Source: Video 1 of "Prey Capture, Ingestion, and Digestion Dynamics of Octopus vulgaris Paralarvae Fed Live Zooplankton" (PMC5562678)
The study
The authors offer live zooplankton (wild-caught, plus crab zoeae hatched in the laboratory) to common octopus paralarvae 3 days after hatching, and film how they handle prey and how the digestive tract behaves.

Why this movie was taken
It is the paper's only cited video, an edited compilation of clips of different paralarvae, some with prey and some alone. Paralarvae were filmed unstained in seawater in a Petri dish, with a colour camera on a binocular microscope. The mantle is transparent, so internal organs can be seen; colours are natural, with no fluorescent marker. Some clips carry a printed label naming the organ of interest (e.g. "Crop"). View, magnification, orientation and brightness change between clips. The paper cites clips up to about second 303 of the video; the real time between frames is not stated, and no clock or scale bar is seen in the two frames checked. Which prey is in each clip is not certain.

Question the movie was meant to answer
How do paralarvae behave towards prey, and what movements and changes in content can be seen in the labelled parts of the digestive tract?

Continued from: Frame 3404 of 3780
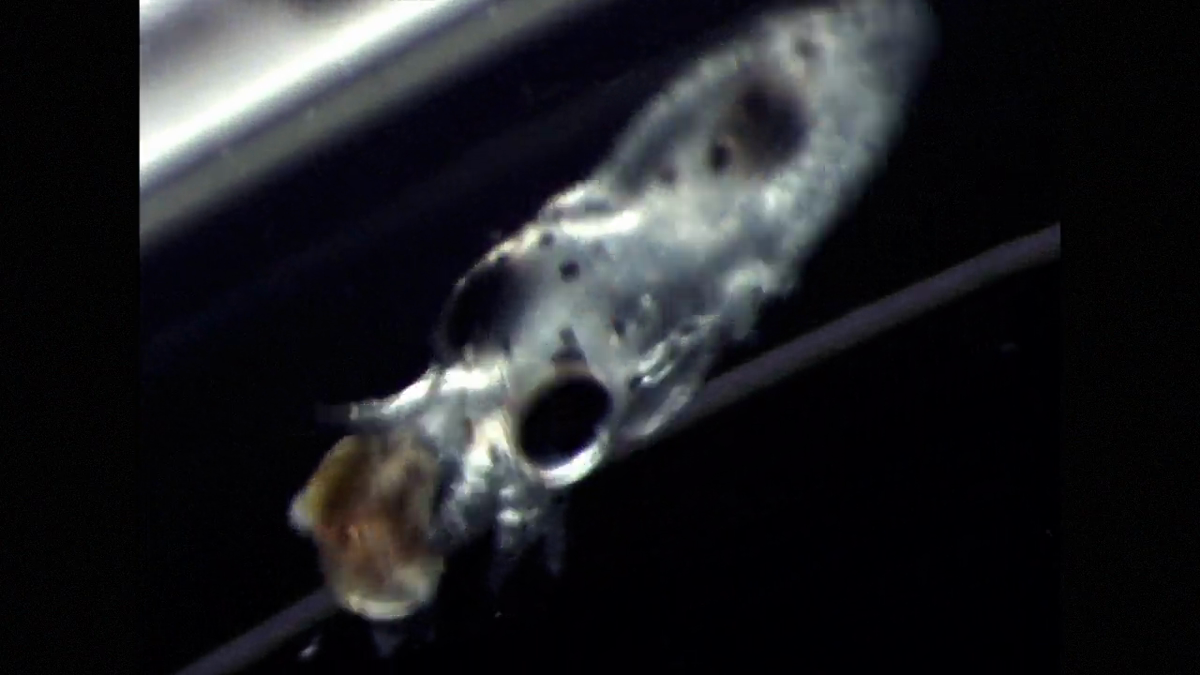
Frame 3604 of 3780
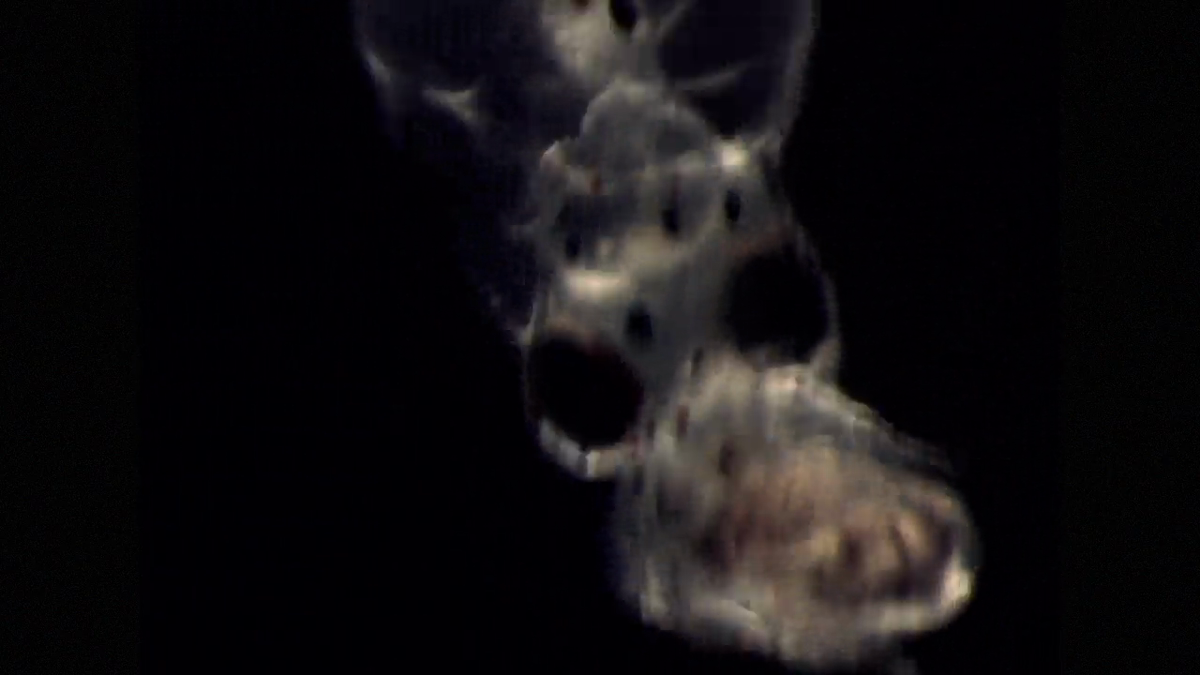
The paralarva gives up the snail. It is still gripping it at frame 3410; by 3417 its body has swung, with the snail out at the arm tips, and by 3424 snail and octopus are apart. The arms then spread empty while the snail lies nearby, its shell still whole and a pale, translucent part, perhaps soft body, beside it. The mantle looks drawn in during this swing, so a jet may have pulled the two apart, or the octopus may simply have let go. Either way the hold ended with no visible opening of the prey, a plain example of an ineffective attack.

Another paralarva then holds a gammarid amphipod, by the caption "Gammaridae". The amphipod, broad and banded with segments, lies across the arm crown and stays roughly crosswise as the pair turns, so the grip probably holds. The mantle opens, draws in to a narrow point around the viscera and reopens wide enough to show the folded gill lamellae, more than once, supporting respiration and perhaps propulsion under load.

The amphipod keeps its intact outline; its overlapping cuticle plates may deny the beak a soft entry point, though that is a guess. Enlarged chromatophores cover the dark viscera while those on the head stay small dots, so crop filling cannot be read. I see no release of the amphipod before the view dims.

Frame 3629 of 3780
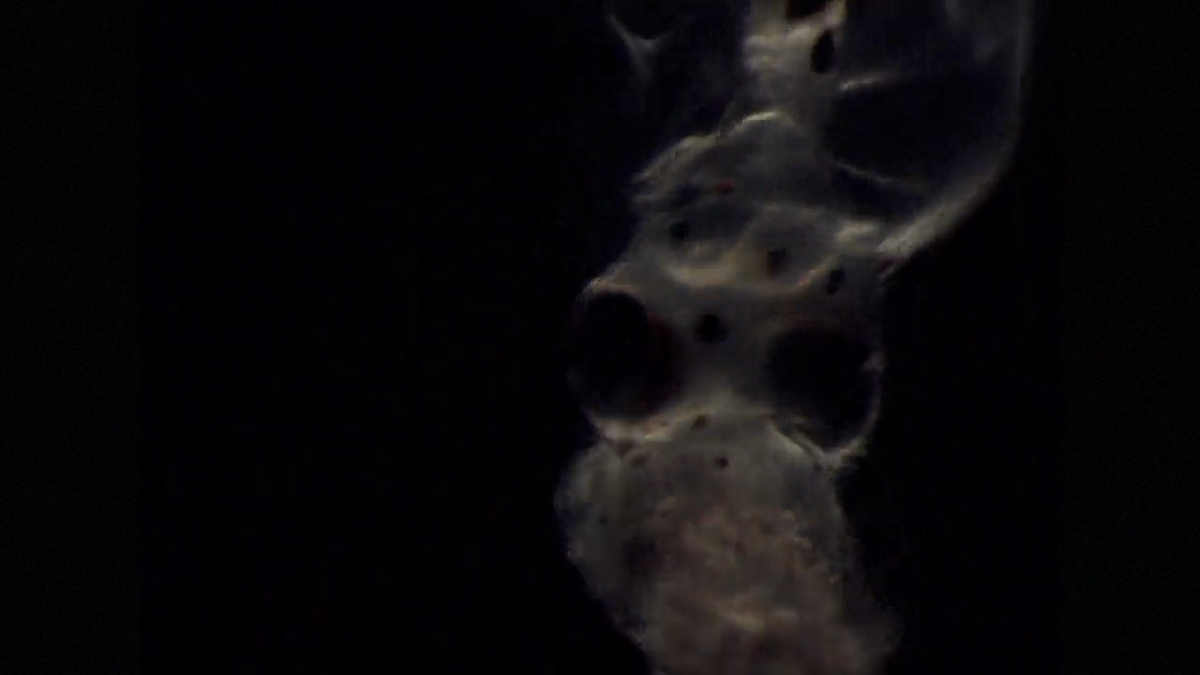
The paralarva keeps its hold on what is probably still the amphipod, and turns with it through a small arc without letting go. The line between its eyes swings from slanted to nearly level, and the arm crown with its brownish prey at first trails at an angle, then comes almost into line with the head. That lag fits a load carried on flexible arms, moved by a jet, by arm and neck muscle or by the surrounding water; prey kicking cannot be excluded.

Translucent tissue bearing small, dark dots covers the prey next to the head. These are probably contracted chromatophores in the octopus's arm skin, so the arms seem wrapped around the prey, not merely touching it, strengthening the case for a real grip. The mantle stays open at least along one side, with no full stroke. The prey's far end leaves view as the clip darkens, so I cannot see release, flesh removal or filling of the crop.

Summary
The paralarva grips prey with its arms, stores food in the crop, and passes digested material to the digestive gland and waste to the mantle cavity. The compilation joins separate clips, so this order is not one animal's timeline. A caption marks a full crop while a crustacean is still held, and a carcass with its general form intact is then released (about 1737–1751). Between 1849 and 2122 four dents travel from front to rear along the crop's dorsal wall, one every 77–84 frames, a regular peristaltic kneading without visible emptying. Captions place food (2216) and reddish pigments (2416) in or entering the digestive gland, which their arrows and the tissue layout suggest is the brown tissue around the ink sac. Faeces gather in the ventral mantle cavity, a small piece first hanging outside as the mantle closes (2696); a longer strand protrudes (2834), lies mostly outside after a strong mantle stroke (2924) and sits beneath the far eye by 2983–3014. From 3064 to 3629, paralarvae hold a crab zoea, shrimp-family prey, a snail and an amphipod, with no feeding visible; the snail is lost or released, with its shell whole, between 3410 and 3424. Mantle ventilation recurs throughout, and the ink sac stays dark where visible.

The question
The movie answers it partly. It clearly shows paralarvae holding varied prey (3064–3629), one separating from a carcass (1751) and another from an unopened snail (3424), and faeces leaving the mantle cavity (2696–3014). Crop peristalsis is well supported by the repeated, one-way dents (1849–2122). Movement of food or pigment into the digestive gland is only suggested (2369, 2534): captions assert it, but the red patch fluctuated without steady growth, I could not follow material across a boundary, and body tilt intervenes. No approach or strike appeared in the frames I saw from the attack section. The snail's separation, and a zoea whose limbs probably still kick in the arms, support reading "ineffective" as failed handling or eating, but the outcome for the other three prey is not shown. Without a clock, contraction rates in seconds and digestion times cannot be given.

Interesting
The crop waves are evenly spaced and always run backward, yet the crop's coloured area does not shrink over four of them. They may mix more than they empty. Confidence is high in the waves, low in the function, because a dorsal outline gives no volume. Fluorescent food filmed from two angles could test it and also separate gut waves from mantle strokes.

Faeces stay bound while the mantle flexes, emerge at the mantle margin, then remain beside the head (2696–3014). Mucus may protect the gills, with expelled water helping to clear waste, although the last move toward the head was mostly over before the next mantle stroke. I am confident of the exit, but less so of the mechanism. Mucus staining and high-speed filming with tracer particles could test it.

Chromatophores form broad plates in the shrimp-holding animal (3217–3312) but stay small dots in the snail-holding one (3404). This could reflect arousal or prey type, but individual or lighting differences could explain it, so confidence is low. Filming the same paralarvae before, during and after offering each prey would test it.

The ink sac rounds as the mantle closes and narrows as it reopens (2924). Mantle pressure might deform the viscera and help move gut contents, but tilt changes its outline too, so confidence is low.

